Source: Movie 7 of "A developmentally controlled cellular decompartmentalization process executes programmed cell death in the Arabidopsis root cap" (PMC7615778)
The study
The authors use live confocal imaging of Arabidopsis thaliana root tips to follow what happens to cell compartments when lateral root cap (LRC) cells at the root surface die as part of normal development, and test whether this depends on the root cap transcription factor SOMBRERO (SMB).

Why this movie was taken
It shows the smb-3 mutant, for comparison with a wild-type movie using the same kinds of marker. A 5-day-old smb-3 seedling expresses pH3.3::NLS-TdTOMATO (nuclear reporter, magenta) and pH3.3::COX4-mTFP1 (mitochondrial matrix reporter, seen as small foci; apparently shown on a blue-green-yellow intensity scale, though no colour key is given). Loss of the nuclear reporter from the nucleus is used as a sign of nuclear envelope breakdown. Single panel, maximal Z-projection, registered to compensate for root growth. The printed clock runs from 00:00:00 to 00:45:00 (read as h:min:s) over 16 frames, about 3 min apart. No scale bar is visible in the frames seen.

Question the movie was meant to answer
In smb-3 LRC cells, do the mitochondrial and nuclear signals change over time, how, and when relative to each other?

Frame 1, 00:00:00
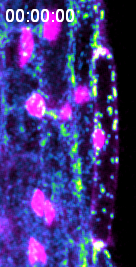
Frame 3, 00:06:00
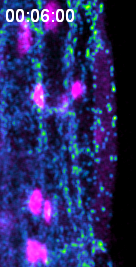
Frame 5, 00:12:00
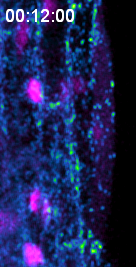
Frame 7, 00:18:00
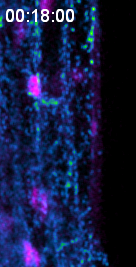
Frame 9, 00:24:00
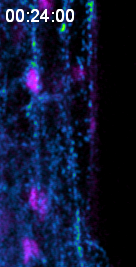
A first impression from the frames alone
The vacuolar space fills before the nucleus empties, suggesting early tonoplast failure in smb-3. The interior is dark at 0 min and evenly filled with weak NLS-TdTOMATO at 3 min, while the nucleus still looks bright and compact. The nucleus fades only by 6 min. The simplest reading is that the tonoplast opens before the bulk of nuclear reporter is released. If so, vacuolar contents could help to break the envelope, a more necrosis-like order than programmed dismantling. The link is inferred: the step lasts one frame interval and the nuclear display is saturated.

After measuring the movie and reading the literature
Vacuole fills as the mutant nucleus leaks
In one dying mutant root-cap cell the nuclear dye spreads into the vacuole between 0 and 3 minutes, but dye was already outside the nucleus and the nucleus was already dimming, so this cell does not show the vacuole breaking first; a minority of mutant cells do, and the paper already plots them (9 of 43).

What cannot be tested comes first: there is no tonoplast marker in these smb-3 movies, frames are 3 min apart and the nuclear display is clipped. Whether vacuolar contents damage the nuclear envelope is therefore untested.

The reader saw the vacuole of one outer smb-3 lateral root cap cell fill with nuclear reporter before the nucleus emptied. The filling is real. Edge-aligned profiles show a hollow cell at 0 min (lumen 21-25, rims 70-80) and a nearly flat one at 3 min (47-51). Bleaching cannot produce a rise.

The unchanged nucleus is not. Area above threshold nearly halves by 3 min (232 to 126) and summed magenta falls to 0.55, against 0.75-0.97 in four other nuclei. Reporter already lies in the cytosolic rim and end caps at 0 min. In Figure 3B, which appears to show this cell, the nucleus goes from white to magenta in the second panel. There the authors mark envelope breakdown, with vacuolar collapse one panel later. Against my reading, the steepest nuclear loss is still at 3-6 min, after most of the filling, and fading or focus may explain part of the early drop. I conclude that the events overlap here; vacuole-first is possible but not shown.

The proposed order does exist in smb-3. In Movie 8 the lumen rises from 8 to 36 at 6 min while the nucleus is undimmed; it fades by 12 min and is gone by 15 min. In wild-type Movie 4, 2 of 2 scorable cells lost the nuclear signal with no earlier lumen filling, though faint signal is cut off in that display. Movies 3 and 6 could not be scored.

The source already holds this. Its text says that collapse comes earlier in smb-3, Figure 3C arrows collapse before envelope breakdown, and Figure 3D plots 43 cells: 9 before envelope breakdown, 11 in the same frame, 23 after. Figure 1G has none before among 27 wild-type cells. The Figure S3 picture could not be opened; its legend was read. Tonoplast rupture before nuclear shrinkage is also known in lace plant.

The count speaks against a general vacuole-to-nucleus route: 34 of 43 mutant cells do not collapse first. The finding is a partly misread example of a disorder the paper quantifies. Nothing new remains except an untested causal idea.

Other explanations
1. True vacuole-first order in this cell (about 20%): cytosolic reporter enters the lumen, then bulk nuclear loss. For: steepest nuclear fall 3-6 min; Movie 8 shows this order. Against: 0.55 nuclear signal by 3 min, authors' opposite arrows.
2. Vacuolar contents break the envelope (under 5%, a subset of rival 1). Untested. Against it as a general route: in 34 of 43 smb-3 cells collapse is scored at or after envelope breakdown, and in Movie 8 the nucleus persists at least 6 min after filling.
3. Projection, defocus or bleed-through fills the lumen (about 5%). For: maximal projection. Against: even rise while other structures fade; blue rises too (42 to 68), as magenta should.
4. The nuclear decline, rather than the filling, is only bleaching or focus (about 15%; would favour rival 1). Other nuclei lose up to 25%, less than 45%, but no focus control exists.

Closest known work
PMC7615778 (source, opened): same mutant and reporters, apparently same cell, with population timing. It plots and arrows vacuole-first smb-3 cells; the passages read state only the earlier mean. Nothing is left as new except the untested causal link. PMC10980337 (commentary, opened): says steps are impaired or delayed in smb-3; no vacuole-first statement in the passages returned. PMC3466136 (lace plant, opened): tonoplast rupture precedes nuclear shrinkage live; different species, normal development, no nuclear leak reporter. PMC5357506 (Zinnia review): abstract only, not opened. Obara 2001: known only through the source's Discussion.

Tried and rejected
Direct nuclear brightness: clipped at 255, so threshold areas, summed magenta and other nuclei were used. Sizing the cytosolic pool: rejected, caps clipped and mixed with mitochondria. Fixed-box lumen medians missed most of the filling because rims entered the box; edge-aligned masked profiles found it. A fixed nuclear box in Movie 8 suggested early nuclear loss (482, 371, 335), but it included the neighbouring nucleus; segmentation showed no loss by frame 3. Movie 6 and Movie 3 could not be scored.

